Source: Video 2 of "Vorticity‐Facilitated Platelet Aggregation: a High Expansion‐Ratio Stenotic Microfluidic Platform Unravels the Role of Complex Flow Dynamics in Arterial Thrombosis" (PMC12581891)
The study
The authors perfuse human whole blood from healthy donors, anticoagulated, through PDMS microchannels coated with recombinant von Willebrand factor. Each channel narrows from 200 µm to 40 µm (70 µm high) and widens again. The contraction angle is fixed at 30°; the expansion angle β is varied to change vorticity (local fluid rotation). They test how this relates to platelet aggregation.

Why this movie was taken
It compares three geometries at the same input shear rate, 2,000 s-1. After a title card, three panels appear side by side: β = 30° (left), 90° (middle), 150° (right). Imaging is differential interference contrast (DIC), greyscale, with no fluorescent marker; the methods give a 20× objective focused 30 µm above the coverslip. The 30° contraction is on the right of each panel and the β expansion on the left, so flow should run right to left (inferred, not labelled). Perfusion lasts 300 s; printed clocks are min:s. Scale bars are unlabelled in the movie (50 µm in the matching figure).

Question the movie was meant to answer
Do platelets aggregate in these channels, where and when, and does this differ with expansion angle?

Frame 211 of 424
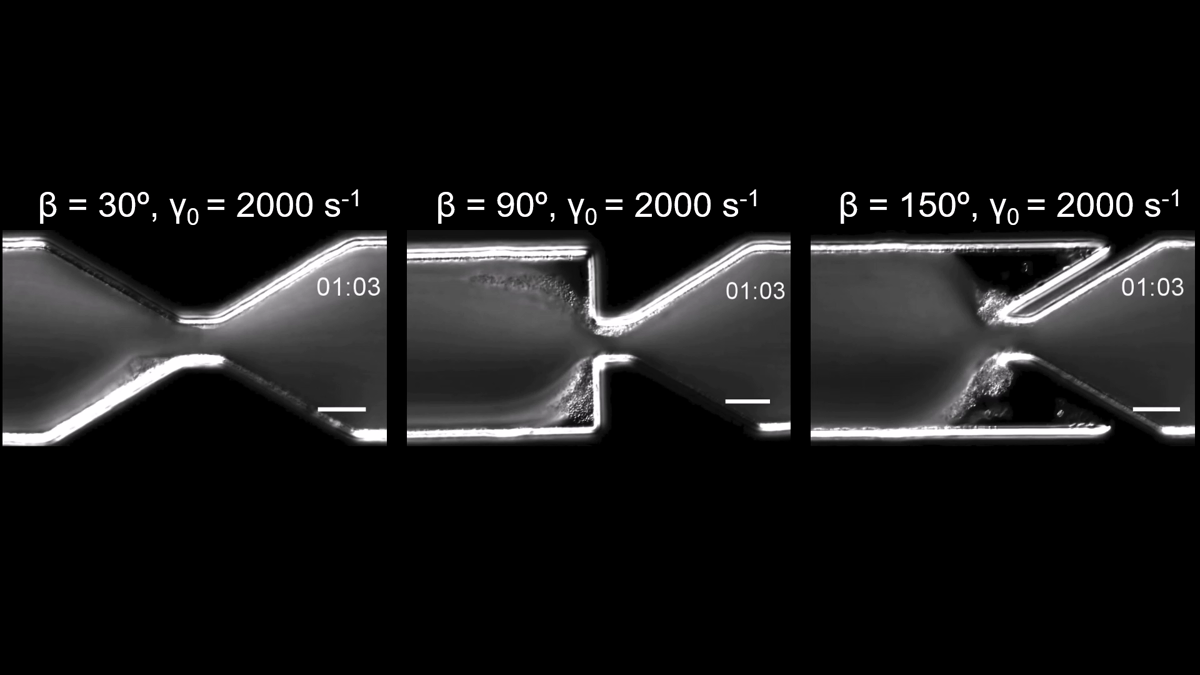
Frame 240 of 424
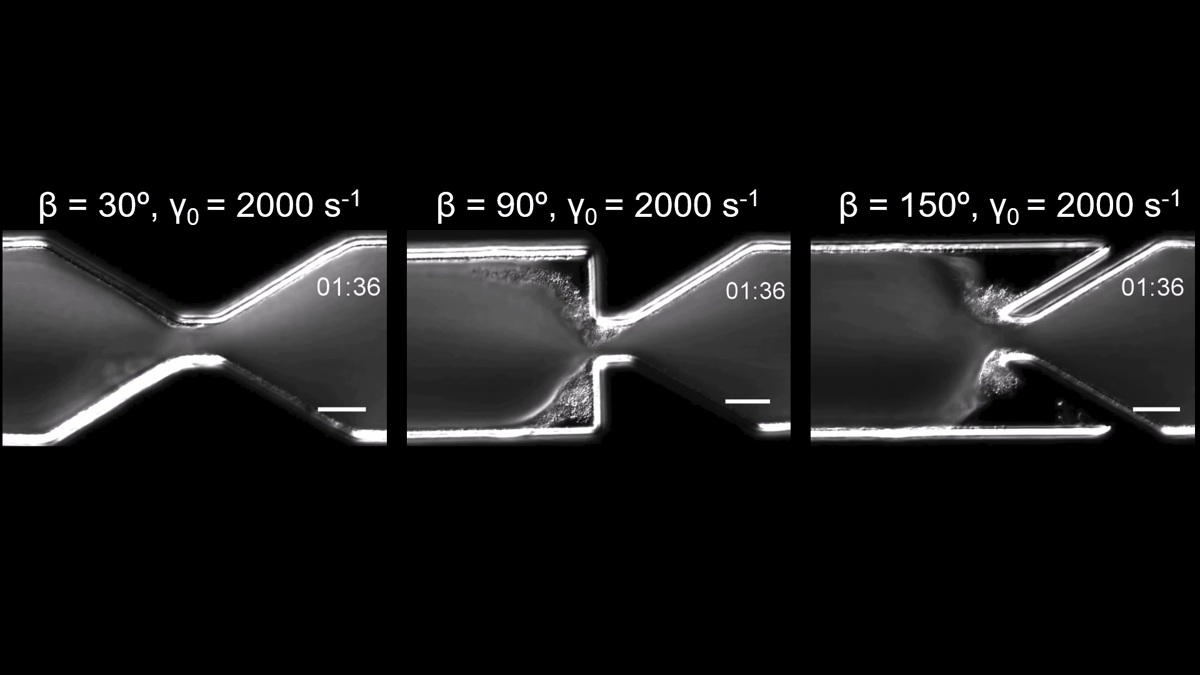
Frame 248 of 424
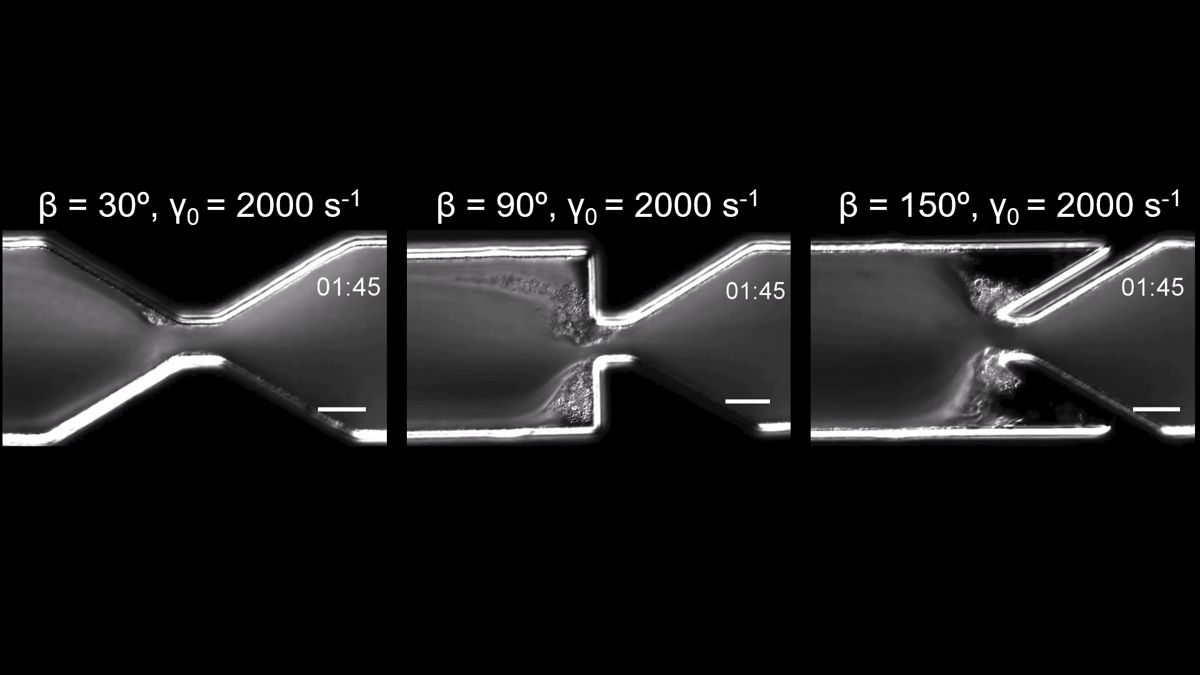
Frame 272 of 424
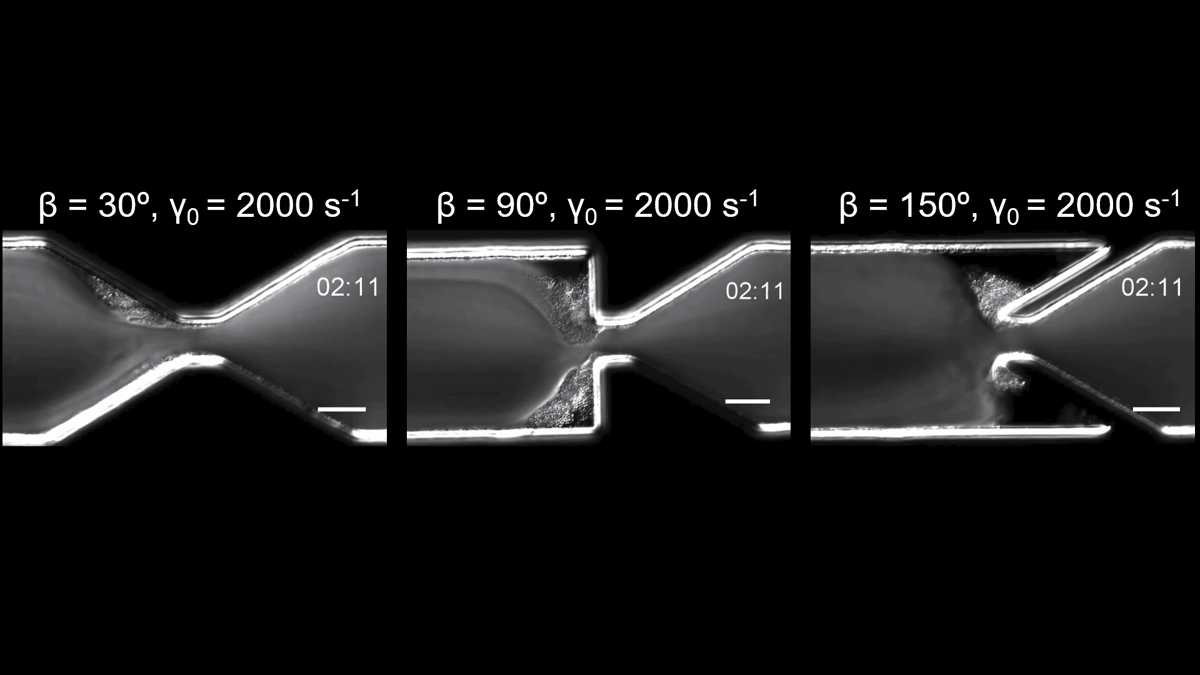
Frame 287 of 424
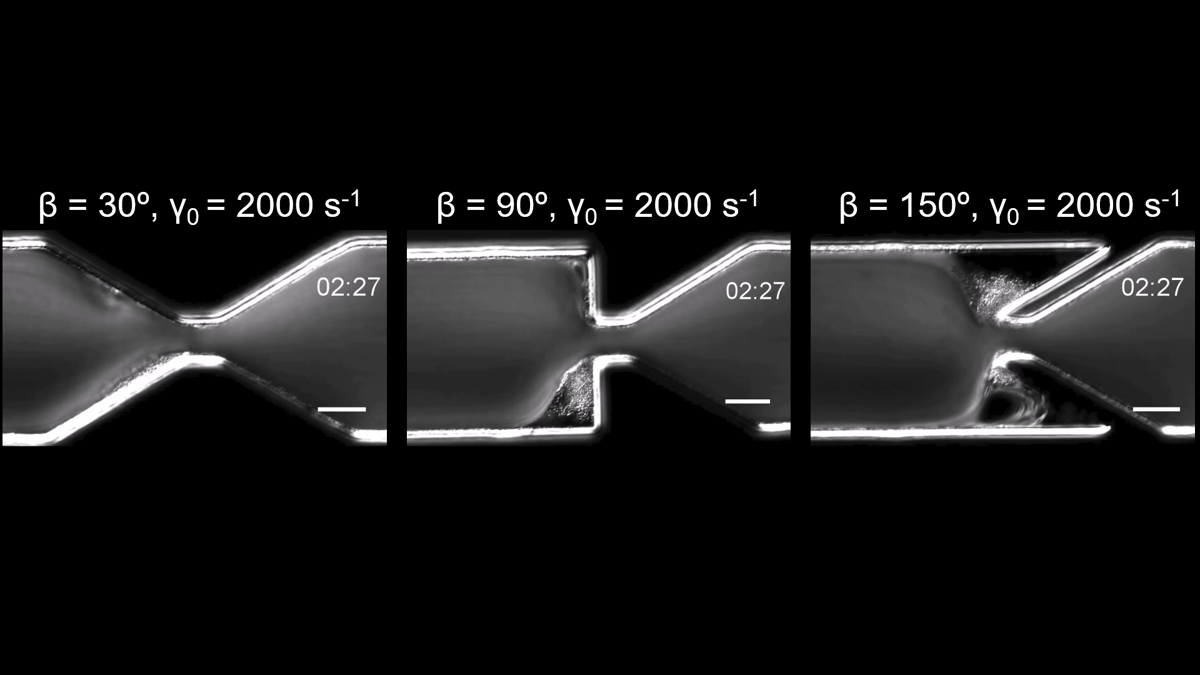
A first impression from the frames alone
Platelet-like material strings along the free boundary between jet and sheltered fluid, not only along VWF-coated walls. Seen: at 90° a granular band about 130 µm long trails from the step into open outlet fluid and stays for tens of seconds. At 150° a granular strand runs from the lip along the jet–eddy boundary nearly to the outer wall, and a thinner beaded strand later follows the same line. Known: VWF can be stretched and self-associate under shear or extension, and can bind platelets as strings. Inference: the separating shear layer may act as a scaffold, with VWF–platelet strands pulled out from the lip. This would link vorticity to thrombus shape differently from longer residence near a wall. A sheet attached to the unseen floor or roof is the main alternative.

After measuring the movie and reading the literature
Clot tails trail from the throat lip
In some narrowed blood channels a clot at the throat grows a grainy tail, in one run about 100-130 µm long for about a minute, and the paper's own fluorescence pictures suggest that such tails are platelets and that one contained von Willebrand factor, but nothing shows that the boundary between jet and eddy builds them.

Human blood forms clots at the lip where these channels widen. The first reader saw grainy strands trailing from the lip and proposed von Willebrand factor (VWF) and platelet strings built on the free layer between jet and eddy. That cause cannot be tested here: the movie has one focal plane, no label and no flow tracking.

The main structures are real but not general: long tails occur in 3 of 6 panels examined closely, on 3 of 12 walls. At β = 90° a granular mass at the throat swings outward within about three frames, is about 100-130 µm long for much of a minute, and is mostly gone just after 1:45. Its grain is stationary for about a second but correlation is largely lost by five frames, as in a known clot. At β = 150° a strand grows from the lip clot nearly to the outer wall and vanishes in one frame. The later 'beaded strand' is not confirmed: the same bright ribbon is there without beads, and the projection is short. At 5,000 s-1 tails are lost and regrow in a different place. The 30° panel, the second 2,000 s-1 run and the low-magnification movie show no long tethered tail in sampled frames.

The paper's pictures help part of the interpretation. At 150° a strand of calcium-labelled platelets runs from the lip toward the wall, and in one untreated clot a projecting tail is platelet-positive and partly VWF-positive. VWF in such tails is therefore likely, although these are other runs and the whole clots contain VWF. The scaffold idea fares worse: the distal 90° band has red-cell fluid on both sides, and other tails lie in mid-outlet.

I favour a lip-anchored platelet clot drawn out by flow (about 0.65). A floor- or roof-attached sheet remains possible (about 0.2): a defocused spot stays fixed after the tail goes. I withdraw an earlier claim that the tail shelters the step corner. The corner was darkening beforehand and becomes darkest later with no long tail.

The paper says that 90° aggregates create a separation surface and that VWF peaks at the stenotic edge, but its text does not name tails. An earlier stenosis study, opened in part, reports lip clots that induce vortices. What is left is the time course: tails that appear, move and disappear. Confocal stacks with VWF and platelet labels at higher frame rate would test attachment, content and cause.

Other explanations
Floor- or roof-attached sheet: about 0.2. For: fixed defocused spot for about 8 s where the tail had been. Against: swing at 193-195 and shift at 248. Needs a stack; not available.
VWF-platelet strand scaffolded by the free shear layer (first reader): about 0.08 for the scaffold cause. For: the 150° strand follows the jet-eddy boundary, as does the Fig. 7A strand; one VWF-positive tail (Fig. 4A). Against: the distal 90° band has red-cell fluid on both sides (1 of 1); 5,000 s-1 tails move from wall to mid-outlet; the Fig. 4A tail points to mid-outlet; whole clots are VWF-positive, so VWF is not specific to the strand. VWF content itself is more likely than not, by inference from Fig. 4A.
Clump carried from upstream and caught: about 0.05 as sole cause. Supplement argues against upstream origin, but from a 150° movie.
Fibrin: about 0.02; the paper reports no fibrin signal in 300 s.
For the 2:44-2:52 item alone, DIC contrast of the red-cell/clear-fluid interface: about 0.7.

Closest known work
PMC12581891 (source, opened): as above; already pictures a platelet strand and a VWF-positive tail and proposes VWF elongation at the edge. Left over: their time course in DIC, including the 90° tail.
PMC3806794 (opened by keyword passages): DIC of human blood in a micro-stenosis; clot at the contraction tip in the expansion, and a vortex induced by clot growth. Same: lip anchoring, clot-induced disturbed flow. Different: passages read describe no swinging tail of about 100 µm.
Not opened, listings only: PMC7596481, PMC6627598, PMC5567343, PMC5742325; leads on high-shear clots, stenotic channels, VWF elongation and VWF strings on endothelium.

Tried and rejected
Claim that the tail shelters the 90° corner: rejected after the full trace. My statement that no VWF image of a tail exists: wrong, corrected by Fig. 4A. Low texture threshold merged the band with wall glow; redone. The 150° corridor reach saturates and merges with wall texture. Duplicate frames (e.g. 214, 254) are not the cause. Video 4 rejected as a repeat. Searches found no opened paper with the same tail.

